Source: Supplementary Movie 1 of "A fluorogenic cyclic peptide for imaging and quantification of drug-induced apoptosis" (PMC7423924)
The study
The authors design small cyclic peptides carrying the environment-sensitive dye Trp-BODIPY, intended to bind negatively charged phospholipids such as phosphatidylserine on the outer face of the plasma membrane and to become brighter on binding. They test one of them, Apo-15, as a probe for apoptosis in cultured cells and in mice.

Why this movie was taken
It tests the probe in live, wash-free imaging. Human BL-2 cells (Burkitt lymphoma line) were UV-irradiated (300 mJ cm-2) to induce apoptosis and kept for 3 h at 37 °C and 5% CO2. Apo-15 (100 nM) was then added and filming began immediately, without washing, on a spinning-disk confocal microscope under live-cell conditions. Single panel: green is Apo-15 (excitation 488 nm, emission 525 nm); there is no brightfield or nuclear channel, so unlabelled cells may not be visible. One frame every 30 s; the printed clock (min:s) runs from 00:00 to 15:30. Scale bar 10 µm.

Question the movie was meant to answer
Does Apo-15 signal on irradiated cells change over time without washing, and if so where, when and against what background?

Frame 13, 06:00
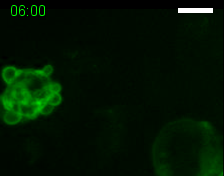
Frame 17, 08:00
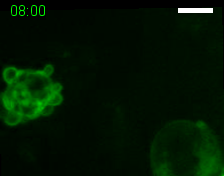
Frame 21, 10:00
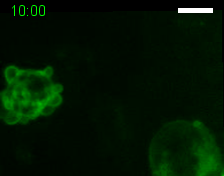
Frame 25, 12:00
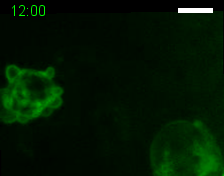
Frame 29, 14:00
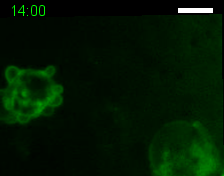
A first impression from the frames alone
Apo-15 labels the inside of the second cell while annexin V stays on its rim. Seen: after the rim appears, the flank brightens and turns granular by 08:00, levels near 12:00, and the centre then fills while the rim gains little. The earlier notes report that annexin V in the companion recording labels the rim but leaves the interior nearly dark. Established: annexin V is a folded protein far larger than a small cyclic peptide, and anionic lipids are abundant on internal membranes. Inference: either the plasma membrane becomes permeable by size, passing the peptide before the protein, or Apo-15 crosses a damaged or intact bilayer unaided. In either case, total Apo-15 signal would combine surface phosphatidylserine with internal anionic lipid and would not measure surface exposure alone.

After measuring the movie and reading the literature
Apoptosis dye fills one cell; annexin mostly doesn't
In one cell filmed while dying, the small dye Apo-15 brightens the inside far more than annexin V does, so in that cell the total dye signal does not measure surface change alone; why it gets inside was not tested.

The cause is untested: neither movie has a permeability dye or a z-stack, and the finding rests on one cell. In that cell (1 of 1 appearing during filming) the observation holds.

Supplementary Movies 1 and 2 are the Apo-15 and annexin V channels of one field with a fixed offset. From about 04:00, when a second Burkitt lymphoma cell comes into view, in-focus Apo-15 reaches half-maximum on the rim at 05:00, on a granular flank at 07:00 and over the dark centre at 11:30, where it is still rising at the end. Between 06:00 and 15:30 the flank goes from 1.2 to 3.0 times the rim and the centre from 0.2 to 1.4 times. For annexin V the same regions end at 0.34 and 0.17, although its rim is brighter; shifting the alignment by up to 4 pixels raises these to at most 0.39 and 0.24. The blebbed neighbour does not fill: its dark core falls relative to its edge. Nor does the Movie 3 neutrophil, at 0.15-0.16 throughout.

Some measurements go the other way. Faint light sits at the flank before the rim appears, in both channels, so part of that signal may come from above or below. Annexin at the centre also rises nearly threefold relative to its rim, from a very low start, and the lowest flank overlaps annexin-positive vesicles. Background climbs on that side, and texture correlation between channels increases late. The cell does not swell during filming. None of these removes the main difference, but they limit what it can prove.

The nearest known result is in the source itself. Supplementary Fig. 9 shows BL-2 cells filled with Apo-15 after a necrotic UV dose and mainly outlined after the apoptotic dose, and the authors tell reviewers that compromised membranes could admit the peptide. Fig. 2a has one arrowed cell with a similar crescent beside an unlabelled, Hoechst-positive nucleus. A leaky dying cell is therefore the best explanation (about 0.70). Entry through an intact membrane and surface signal out of plane remain possible (0.13 and 0.12). Whether size excludes annexin, or 5 nM annexin is simply scarce and slow, cannot be decided; dextrans larger than annexin are reported to enter late secondary-necrotic cells.

What is left as new is small: the time course, and that it happens in the cell presented as apoptotic in Fig. 3e, from the movie quantified in Fig. 3f. For this cell, the late Apo-15 excess is mostly not at the rim. Nothing here shows how common that is.

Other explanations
(a) Apo-15 crosses or is taken up through an intact apoptotic membrane, about 0.13. For: amphipathic cyclic peptide; Fig. 2a cell is called apoptotic. Against: 0 of 1 Movie 3 neutrophil fills, 0 of 1 blebbed neighbour fills, S9 apoptotic BL-2 are mainly outlined, one with a folded internal membrane. One cell each, so weak.
(b) Upper or lower surface, or out-of-focus blebs, about 0.12. For: single plane; flank light in both channels before the rim is in focus; annexin-positive vesicles at the lower right. Against: from frame 9 the annexin flank falls back to 18-19 and only recovers to about 35, while Apo-15 flank climbs to 90. A chromatic focus difference is not excluded.
(c) Rising background or free dye, about 0.03 as main cause. For: background triples at the right. Against: the flank rises before it; the centre ends 24 levels above local background.
(d) Annexin bleaching or depletion as sole cause, about 0.02. For: annexin on the blebbed cell falls about 63%. Against: the channels already differ at frames 13-21 while the annexin rim still rises.
Size-selective entry against annexin merely being scarce or slow cannot be separated.

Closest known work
Nearest: PMC7423924 (opened in passages; source): interior Apo-15 in necrotic BL-2, same probe and line, with leak as the authors' explanation. Left as new: the time course, and that it occurs in the cell shown as apoptotic at 300 mJ cm-2.
PMC8720079 (opened, passages): dextran uptake in apoptosis-driven secondary necrosis; interpolated size entering 50% of cells about 53-125 kDa depending on time and GSDME. Same idea of size-limited leak; different cells and no lipid probe.
PMC3411662 (opened, passages): permeabilised Leishmania bind annexin V through other lipids; there annexin itself labels them.
PMC4372538 (opened, passages): peptide PSP1 against annexin V on early apoptotic H460 cells, membrane targeting.
PMC8991960 (opened by keyword, no match).

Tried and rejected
Automatic circle fit to the rim: biased because the cell is cut off (radius 20-32 px, residuals 2-6 px); replaced by fixed registered regions. Hole-threshold measure on Movie 3 failed; replaced by disc against rim. Registration on cell 2 alone became unstable after frame 21; blebbed cell used and +/-4 px slack tested. Swelling: looked for, not seen. Texture correlation in the vesicle cluster was negative (-0.07 to -0.49) although both channels are bright there, so texture correlation is weak evidence in cell 2 and I no longer lean on it. 'Rim strictly first' rejected for the out-of-focus frames. Literature searches for Apo-15 interior entry over time found nothing beyond the source.

